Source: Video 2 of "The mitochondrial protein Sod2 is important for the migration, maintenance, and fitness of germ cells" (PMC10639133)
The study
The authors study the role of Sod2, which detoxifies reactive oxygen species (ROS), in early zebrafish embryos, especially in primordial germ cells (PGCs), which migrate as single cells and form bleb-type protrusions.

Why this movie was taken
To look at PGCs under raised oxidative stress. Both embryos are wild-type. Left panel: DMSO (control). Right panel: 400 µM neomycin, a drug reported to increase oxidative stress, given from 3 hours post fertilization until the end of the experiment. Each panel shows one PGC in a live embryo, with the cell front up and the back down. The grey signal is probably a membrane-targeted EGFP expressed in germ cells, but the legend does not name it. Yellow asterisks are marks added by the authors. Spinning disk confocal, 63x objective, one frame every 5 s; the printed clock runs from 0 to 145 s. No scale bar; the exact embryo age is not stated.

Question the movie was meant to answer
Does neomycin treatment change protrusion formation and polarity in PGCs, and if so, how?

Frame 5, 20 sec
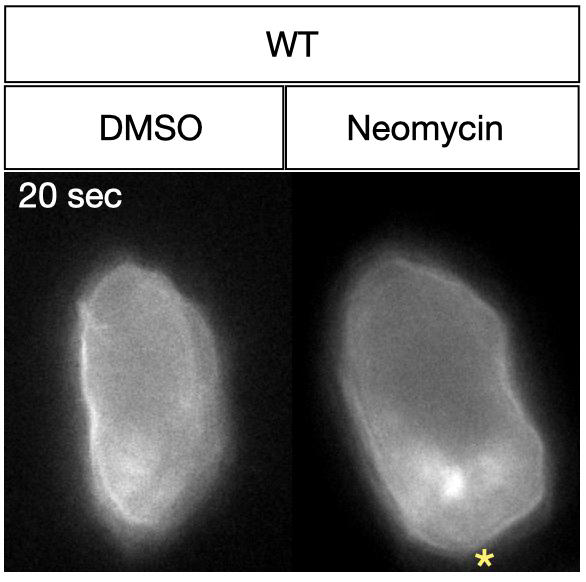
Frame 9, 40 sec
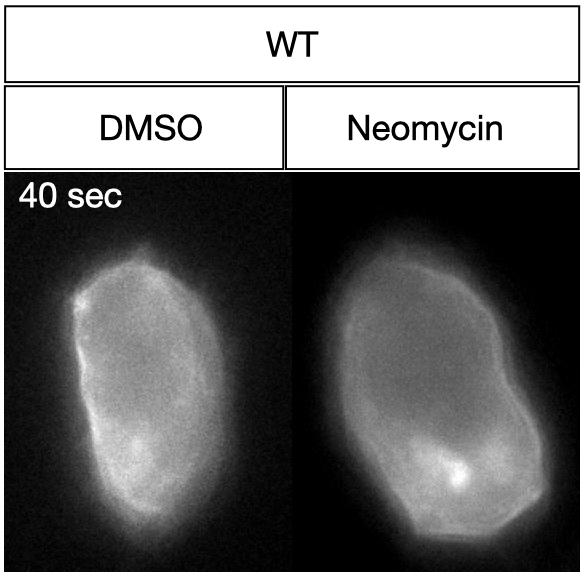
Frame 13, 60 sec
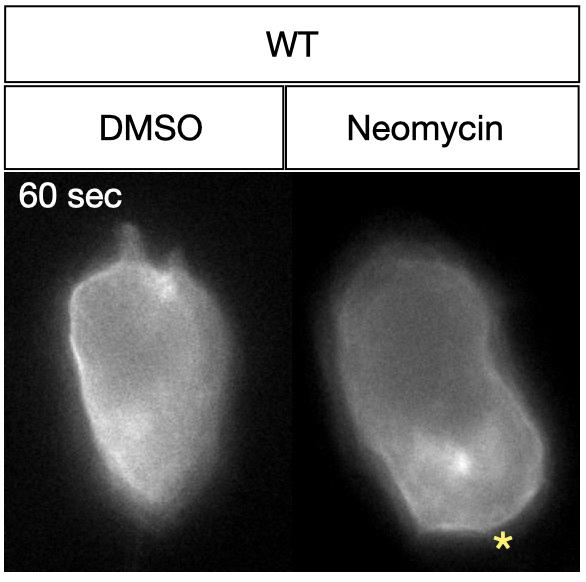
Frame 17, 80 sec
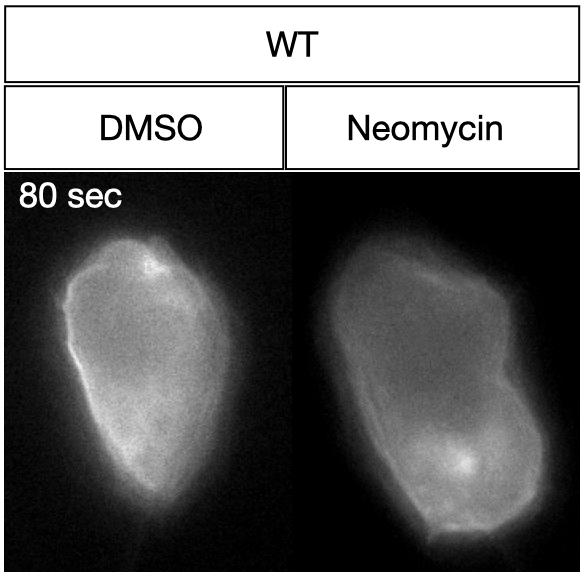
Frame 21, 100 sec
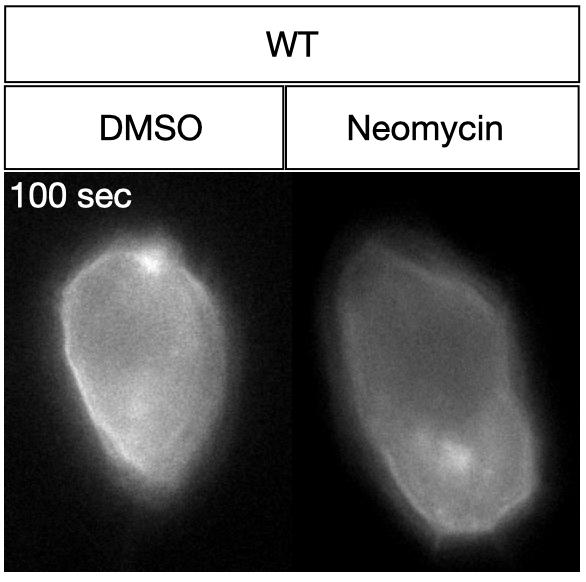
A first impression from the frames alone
One waist behind the probable nucleus may drive the rear and shoulder bulges together. Seen: both flanks narrow by about 50-60 s, and one side deepens into a notch by 65-80 s. The rear corner rounds out (55-65 s) and the front shoulder swells (60-75 s) on the same side, one on each side of this notch. The notch lies close to the boundary between a large dim front compartment and the bright rear. Inference: the dim compartment probably includes the nucleus, so the cell may be constricting just behind it, with the nucleus partly blocking forward flow. Trapped rear cytoplasm would then bulge at the rear. This suggests misplaced contraction plus an internal plug, not only a weak rear cortex. A squeezing neighbour could give the same shape.

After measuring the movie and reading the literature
One-sided dent without a clear waist
One drug-treated fish germ cell dents for about 40 seconds on one side while a bulge forms ahead of the dent, but there is no dent on the other side and the rear half does not grow, so a blocked waist inflating the back is not supported.

The cause cannot be tested here: there is no nuclear, myosin or neighbour label, one plane, and one event in one neomycin-treated cell. What can be tested is whether the shape changes match a waist that inflates both ends. Mostly they do not.

The dent on the right flank is real. It deepens from about 5 to 14.6 px at frame 15, about 9% of cell width, and has returned to baseline by frame 20; three thresholds agree on the peak. The shoulder ahead of it moves out 18 px in frames 11-15, and a 7 px inward dip starts slightly earlier.

There is no matching dent on the left: at most 3.2 px during frames 10-16. That flank simply retracts along the rear half. The rear corner regains only 2-6 px after withdrawing 16 px. From frame 9 to 15 the sectional area behind a fixed line falls, and the area in front rises, at all three thresholds. The dent lies 20-30 px ahead of the dim compartment's rear edge. In this cell, 3 of 4 marked rear blebs come when the dent is at baseline or shallower.

Some measurements go the other way. The bright organelles move forward until frame 12 and then stall through frame 18, when the dent is deepest, and the dim boundary stalls too. At the strictest threshold the front area gains only from frame 14. A brief slowing of forward flow is therefore possible. The dim zone may be the nucleus, as Golgi lies at the rear of these cells.

The comparison movie does not settle it. No cell shows the full sequence. The mutant cell makes a side bleb and a rear bleb together, but its marked rear blebs come with some flank concavity, so I withdraw it as a clean case of rear blebbing without a waist. The rescued cell has a concave flank near a bright neighbour and no marked rear bleb.

The best account is ordinary: a new bulge forms while the rear retracts, as described for these cells, and the dent is mainly the saddle between them. A pressing neighbour or local contraction could explain the early dip. The paper reports more blebs and lower polarity with neomycin; Figure 4F displays this dented cell without comment, and a text search for waist or constriction terms found nothing. What is left is one unreplicated shape event of a known kind, of low interest.

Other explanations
1. Indentation by an unlabelled neighbour or gap, 20%. For: one-sided, local, reversible; dent stays at y=209-234 in frames 11-20. Against: nothing visible; no tissue landmark, so untested.
2. Local flank contraction that helps push out the shoulder, 15%. For: dip leads the shoulder by 1-3 frames. Against: rim not brighter; no myosin signal; n = 1.
3. The reader's model, constriction behind the nucleus with the nucleus as plug, 5%. For: dip comes first; rear-corner rebound of 2-6 px coincides; organelles stall in frames 13-18; dim zone ahead of bright organelles fits a nucleus, as Golgi and MTOC lie at the PGC rear (PMC8260996). Against: no left-flank dent; dent lies ahead of the dim zone's rear edge; rear area does not grow (from frame 12 to 16 it falls about 600-660 px at all three thresholds); 3 of 4 marked rear blebs come without a deep dent.
4. Focus or tilt, 5% for the whole event. For: front-left blurs. Against: the right rim stays sharp and the dent is reversible.

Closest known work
Nearest: PMC6391022 (passages opened): in zebrafish germ cells bleb inflation goes with inflow and retraction of distant parts at constant volume. Same: one part expands while another retracts. Left as new: only a transient one-sided flank dent in 1 neomycin cell, with untested cause.
PMC7588466 (passages opened): blebs at opposite ends also occur in control germ cells and are linked to rear myosin; no neomycin.
PMC9337749 (passages opened): review; local contraction may favour local blebs if pressure does not equilibrate. Same general idea as the local-contraction rival.
PMC10110502 (passages opened): cortical tension of neighbours changes bleb frequency; bears on the neighbour rival.
PMC8260996 (passages opened): Golgi and MTOC at the rear.
PMC4328143: listing seen, not opened.

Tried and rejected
First edge kymograph caught the panel border. Next script gave edges, then failed on missing values, redone in checks. Hull depth on the neomycin cell was dominated by the blurred front-left edge. Sod2-rescued cell's outline was contaminated by its neighbour; judged by eye.
Withdrawn: my earlier claim that Video1's mutant cell makes rear blebs without any concavity. Chord tests show 5-7 px on both flanks during its first marked blebs (frames 1-3), and on the left, at the side bleb, 4.8-23.1 px in frames 16-19 with failed outlines in frames 13-15; the right flank was smooth then, at most 1.5 px. It is 0 clean cases of 2 episodes.
Withdrawn: that organelles keep moving forward throughout the dent; they stall from frame 13. Tissue drift could not be tested.

